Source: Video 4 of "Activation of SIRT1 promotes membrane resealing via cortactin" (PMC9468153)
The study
The authors wound the plasma membrane of cultured cells and isolated mouse muscle fibres with a laser, and test what resveratrol (an activator of the deacetylase SIRT1), SIRT1 and the actin-binding protein cortactin do in resealing.

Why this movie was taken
It belongs to the basic FM 1-43 assay in C2C12 myotubes. By its number and place in the text it is the resveratrol-treated myotube, paired with a vehicle (DMSO) control in Video 3; no label in the frames confirms this. Treatment was for 12 h (dose given as 50 µM in the results, 30 µM in the methods). Green is FM 1-43, a membrane-impermeable dye in the medium, used to follow dye entry. The red mark is the laser injury point (1 µm × 1 µm, 405 nm, 15 pulses over about 20 s). Single confocal view. Stated protocol: 20 s before injury, then 4 min after, every 5 s; no clock or scale bar in the frames.

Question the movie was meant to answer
After laser injury, does FM 1-43 signal change in a resveratrol-treated myotube, and if so where, when and how much?

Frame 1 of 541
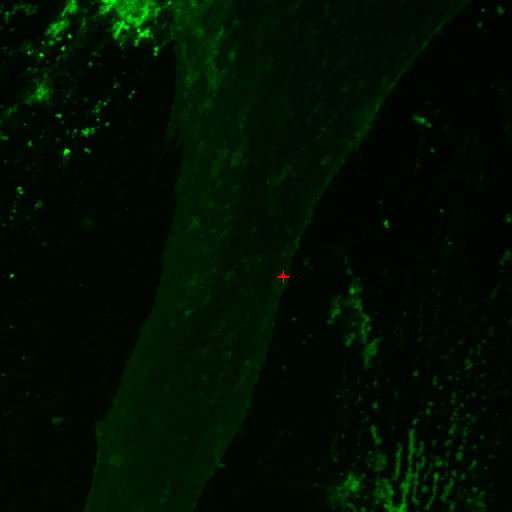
A C2C12 myotube, the multinucleate cell made when myoblasts fuse, runs through the field with its plasma membrane apparently still sealed. FM 1-43 in the medium cannot cross that membrane, and it fluoresces strongly only once inserted in lipid. In keeping with an intact barrier, the cell body is only faintly labelled, with a thin, slightly brighter line of surface membrane along parts of its margin and weak patches that could be surface folds or endocytosed dye. The planned injury point lies just inside one margin, and there is no dye focus there yet, so this is most likely the pre-injury baseline. The much brighter clumps and streaks outside the myotube are probably dye on membrane remnants or neighbouring cells; they are not a sign of damage to this cell.

A laser hole would admit calcium and let dye reach internal membranes. In muscle generally, calcium recruits vesicles, annexins, dysferlin and cortical actin to close such holes, usually within seconds to minutes. Resveratrol, which presumably was given here, may help by activating SIRT1, which can deacetylate cortactin and alter its binding to actin. The test is how far and how long dye signal grows from the wound: prompt resealing should keep it small and make it plateau.

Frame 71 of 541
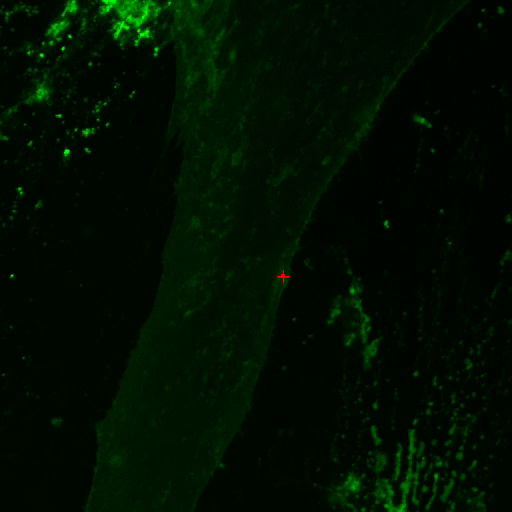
The myotube's membrane has been breached, and FM 1-43 is entering at the injury point. The cell holds its baseline for about the first 20 s. Then the membrane and cytoplasm around the mark begin to brighten at about 25 s, and by 35 s they stand roughly 55% above baseline (5 s per image assumed). Dye that passes through a hole meets internal membranes and fluoresces as it inserts into them, so a focus that starts at the mark and grows is what an open lesion should produce.

The labelled patch is still small, reaching inward only about a fifth of the cell's width, while the rest of the body stays at baseline. That confines the breach to the laser site and argues against a general leak. With the stated protocol this is during or just after the pulses, so the hole is probably open and calcium is presumably entering with the dye, although nothing here reports calcium. The myotube keeps its outline, with no contraction or blebbing to suggest gross calcium overload.

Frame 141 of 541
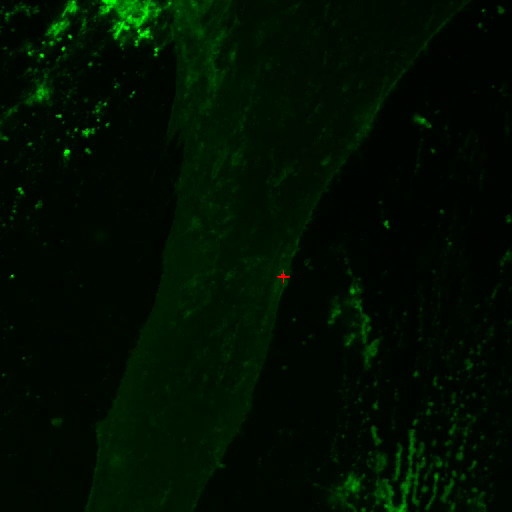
Dye keeps entering the myotube and now spreads inward from the wound. Signal beside the injury point has climbed from about 55% to a little over 80% above baseline. A fan of weaker labelling reaches about a third of the way across the cell, and somewhat farther along its margin. Membranes nearest the mark brightened first and those deeper in follow later, the order expected when dye passes through one hole and moves on through internal membranes and cytoplasm.

The rise at the wound is slowing: it gained more in the ten seconds after dye first appeared than in these 35 s (about 70 s into the recording). The hole is probably narrowing as repair begins, though local membranes filling with dye would also slow the rise. In human myotubes, annexin A6 reaches a laser wound within seconds and forms a cap in about a minute (PMC7409186). No such protein is labelled here. The far side of the cell remains at baseline, so the damage is still local.

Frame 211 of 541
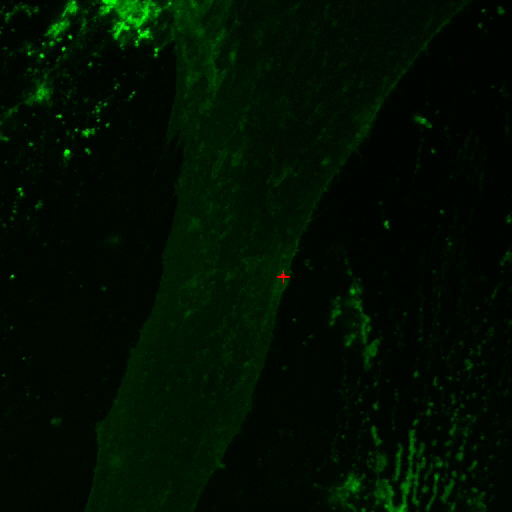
The wounded myotube continues to take up or redistribute FM 1-43, but more slowly at the wound itself. Signal beside the injury point reaches about twice its baseline. The weaker labelling deeper in now gains at least as much as the wound does, and its front approaches the middle of the cell. Dye already inside is therefore probably spreading from membrane to membrane while the supply through the hole falls, although a small persistent leak would look similar.

With even playback this is about 105 s in, roughly 80 s after dye first appeared. Wild-type human myotubes reach an FM 1-43 plateau at about this time after a micrometre-sized laser wound (PMC7409186), so this cell, still gaining dye, has not clearly finished resealing. A small dye-labelled knob also appears on the margin at the mark, perhaps membrane pushed out or shed at the repair site. The far margin stays at baseline and the outline holds.

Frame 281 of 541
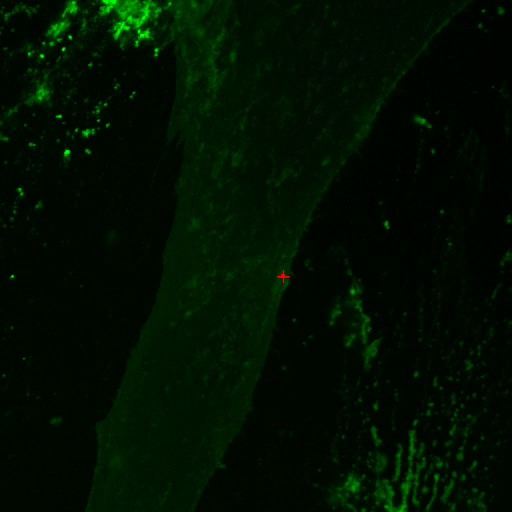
The myotube's dye-filled region is still widening, while the wound itself brightens only a little more, to about 110-115% above baseline. Labelling now reaches the middle of the cell, and the part of the visible cell body raised by more than a fifth grows from about 15% to 21%. This slow, outward-weighted gain fits spread of dye that has already entered plus a diminishing supply, as expected while a lesion closes. It does not by itself show that the hole is shut.

Beside the mark, the small knob on the margin draws out into a fine dye-labelled thread that projects into the medium. In human myotubes, FM 1-43-stained filaments at laser wounds have been interpreted as extensions of the cell membrane that may help plug the hole (PMC7409186). That is a plausible reading here, but shed membrane or a cell spike would look alike. With even playback this is about 140 s in, and the cell still shows no gross contraction or blebbing.

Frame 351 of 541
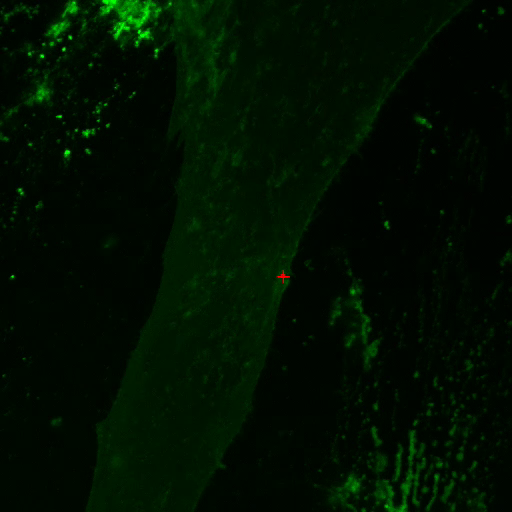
FM 1-43 gain at the wound is tapering: signal beside the injury point edges up only to about 110-125% above baseline, and the half-labelled zone toward the middle of the cell rises a little further. A sharply falling rate while the inner zone catches up is what a nearly closed hole should give, with the dye inside evening out through internal membranes. Local membranes approaching saturation with dye could add to the slowing.

With even playback this is about 175 s in, some 150 s after dye first appeared, so the taper comes later than the roughly 80 s reported for human myotubes under a different laser (PMC7409186). The fine thread still projects from the margin at the mark, so it is a lasting structure and not a passing flicker. The far side of the cell still gains no dye, and the dye-rich material outside keeps its brightness, so bleaching is not what makes the curve flatten.

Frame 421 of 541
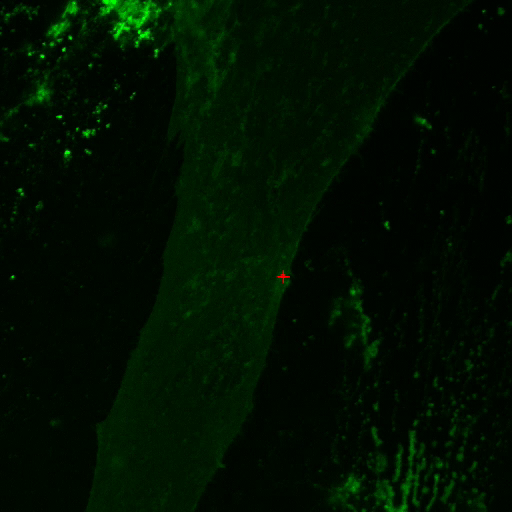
The myotube is reaching a plateau. FM 1-43 beside the injury point settles at about 115-130% above baseline, hardly higher than before, and only the inner zone still gains slightly. A dye supply that has nearly stopped, with the medium still full of dye, is the signature this assay uses for resealing, so the lesion is probably closed or almost closed about 210 s into the recording.

The margin at the mark now bulges outward by a very small amount, while the margin on either side keeps its position. In C2C12 cells, vesicles gathered under a laser wound were reported to fuse into a convex patch in controls, whereas SIRT1 inhibition left the membrane concave (PMC6594621). The bulge fits that convex form, but it is near the limit of resolution, and no vesicles or repair proteins are labelled to show what fills it. The thin thread still projects beside it. The far third of the cell remains almost unlabelled.

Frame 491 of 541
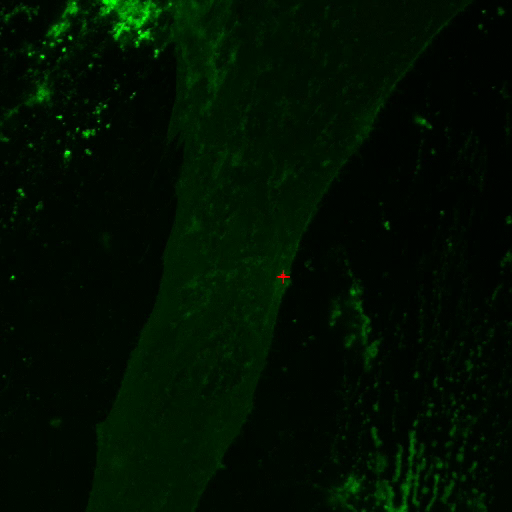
The myotube holds its plateau: FM 1-43 beside the injury point no longer rises, varying by only a few percent over this half minute. The deeper zone and the margin strip farther along the cell gain slightly, so the dye already inside still redistributes a little. With dye still in the medium, a level held this long argues that the wound is closed at this sensitivity. Dye-saturated local membranes remain the main alternative.

The fine thread beside the mark disappears early in this interval, leaving the small outward bulge of the margin in place. The cell may have withdrawn or shed the thread, or it may have left the optical section, since focus drifts slightly by now. With even playback this is about 245 s in. The cell keeps its width and shows no late contraction, so calcium balance has probably recovered, although calcium is not measured.

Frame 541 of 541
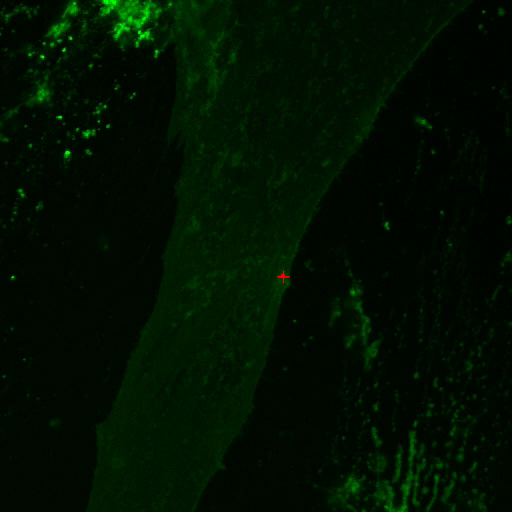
The myotube ends the recording with a stable patch of FM 1-43 at its wound. Signal beside the injury point stays a little over twice its baseline, neither climbing nor fading. The labelling still thins out toward the middle of the cell, and the far margin never gained dye. The small outward bulge at the mark also persists.

Over the whole movie, dye enters at about 25 s, rises steeply for some 20 s, then ever more slowly, and levels off about 200 s into the recording. Continued entry through an open hole should have kept adding dye, as reported for human myotubes that fail to repair (PMC7409186). The plateau, the confined spread and the intact outline together fit a real lesion that resealed, although saturation of local membranes cannot be fully excluded. Nothing here reports SIRT1, cortactin or actin. Whether resveratrol sped the closure or limited the entry depends on replicate DMSO controls wounded equally.

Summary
A C2C12 myotube depends on its plasma membrane to keep calcium and external solutes out. FM 1-43 reports a breach because it cannot cross that membrane and brightens on inserting into lipid. Here the cell is faint and steady for about 20 s (frames 1–41), then dye enters at the injury point from about 25 s (frame 51). Signal there is about 55% above baseline by 35 s (frame 71), about doubled by 105 s (frame 211), and flat at a little over twice baseline from about 200 s (frames 421–541). Labelling spreads inward in order of distance, passing a third of the cell's width by 70 s and the middle by 140 s, and never reaches the far margin. The slowing and plateau fit a lesion that resealed, as does the lack of gross contraction or blebbing; dye saturation of local membranes is the main alternative. In muscle generally, incoming calcium recruits annexins, dysferlin, vesicles and actin to close such holes, but none is labelled here.

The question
Yes. FM 1-43 rises after injury: it starts at the mark, reaches 2.1–2.3 times baseline there after background correction, and falls off with distance. Within about four fifths of a cell width the mean gain is about 40%. Away from the wound the signal stays near baseline once a late rise in background haze is removed. Times assume 5 s per image. In the presumed DMSO movie (Video 3), the same measurement shows a similar relative peak at the wound but a faster rise (plateau within about 50 s of dye entry) and more dye nearby (about 70% at peak). One pair of cells of different shape and starting brightness, without confirmed labels, cannot show a resveratrol effect. Loss of SIRT1 activity increased dye entry in C2C12 cells (PMC6594621), so the direction is plausible.

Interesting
1. A fine dye-labelled thread grows from the margin at the mark (about frames 181–441) and is gone by frame 461, while the margin there bulges slightly outward. These could be membrane extension and a convex repair patch, as described in PMC7409186 and PMC6594621. I am fairly sure of the thread, less of the bulge, which is near the resolution limit. Faster z-stacks with labelled annexin and LifeAct would test this.

2. The myotube bears small spikes on both margins, already present before injury (frame 41). Those on the wounded side look slightly more distinct from about frame 281. They could be retraction fibres or filopodia, but slight focus drift could also sharpen them. LifeAct imaging with and without wounding would test this, and cortactin knockdown its role.

3. Dye-rich puncta and streaks outside the cell line up in parallel rows, roughly along the myotube. They could be membrane tracks left by cells, or the adherent surface of a thin neighbour. The alignment is clear, the identity uncertain. Brightfield, a cytoplasmic label and staining for integrin or tetraspanins would help.

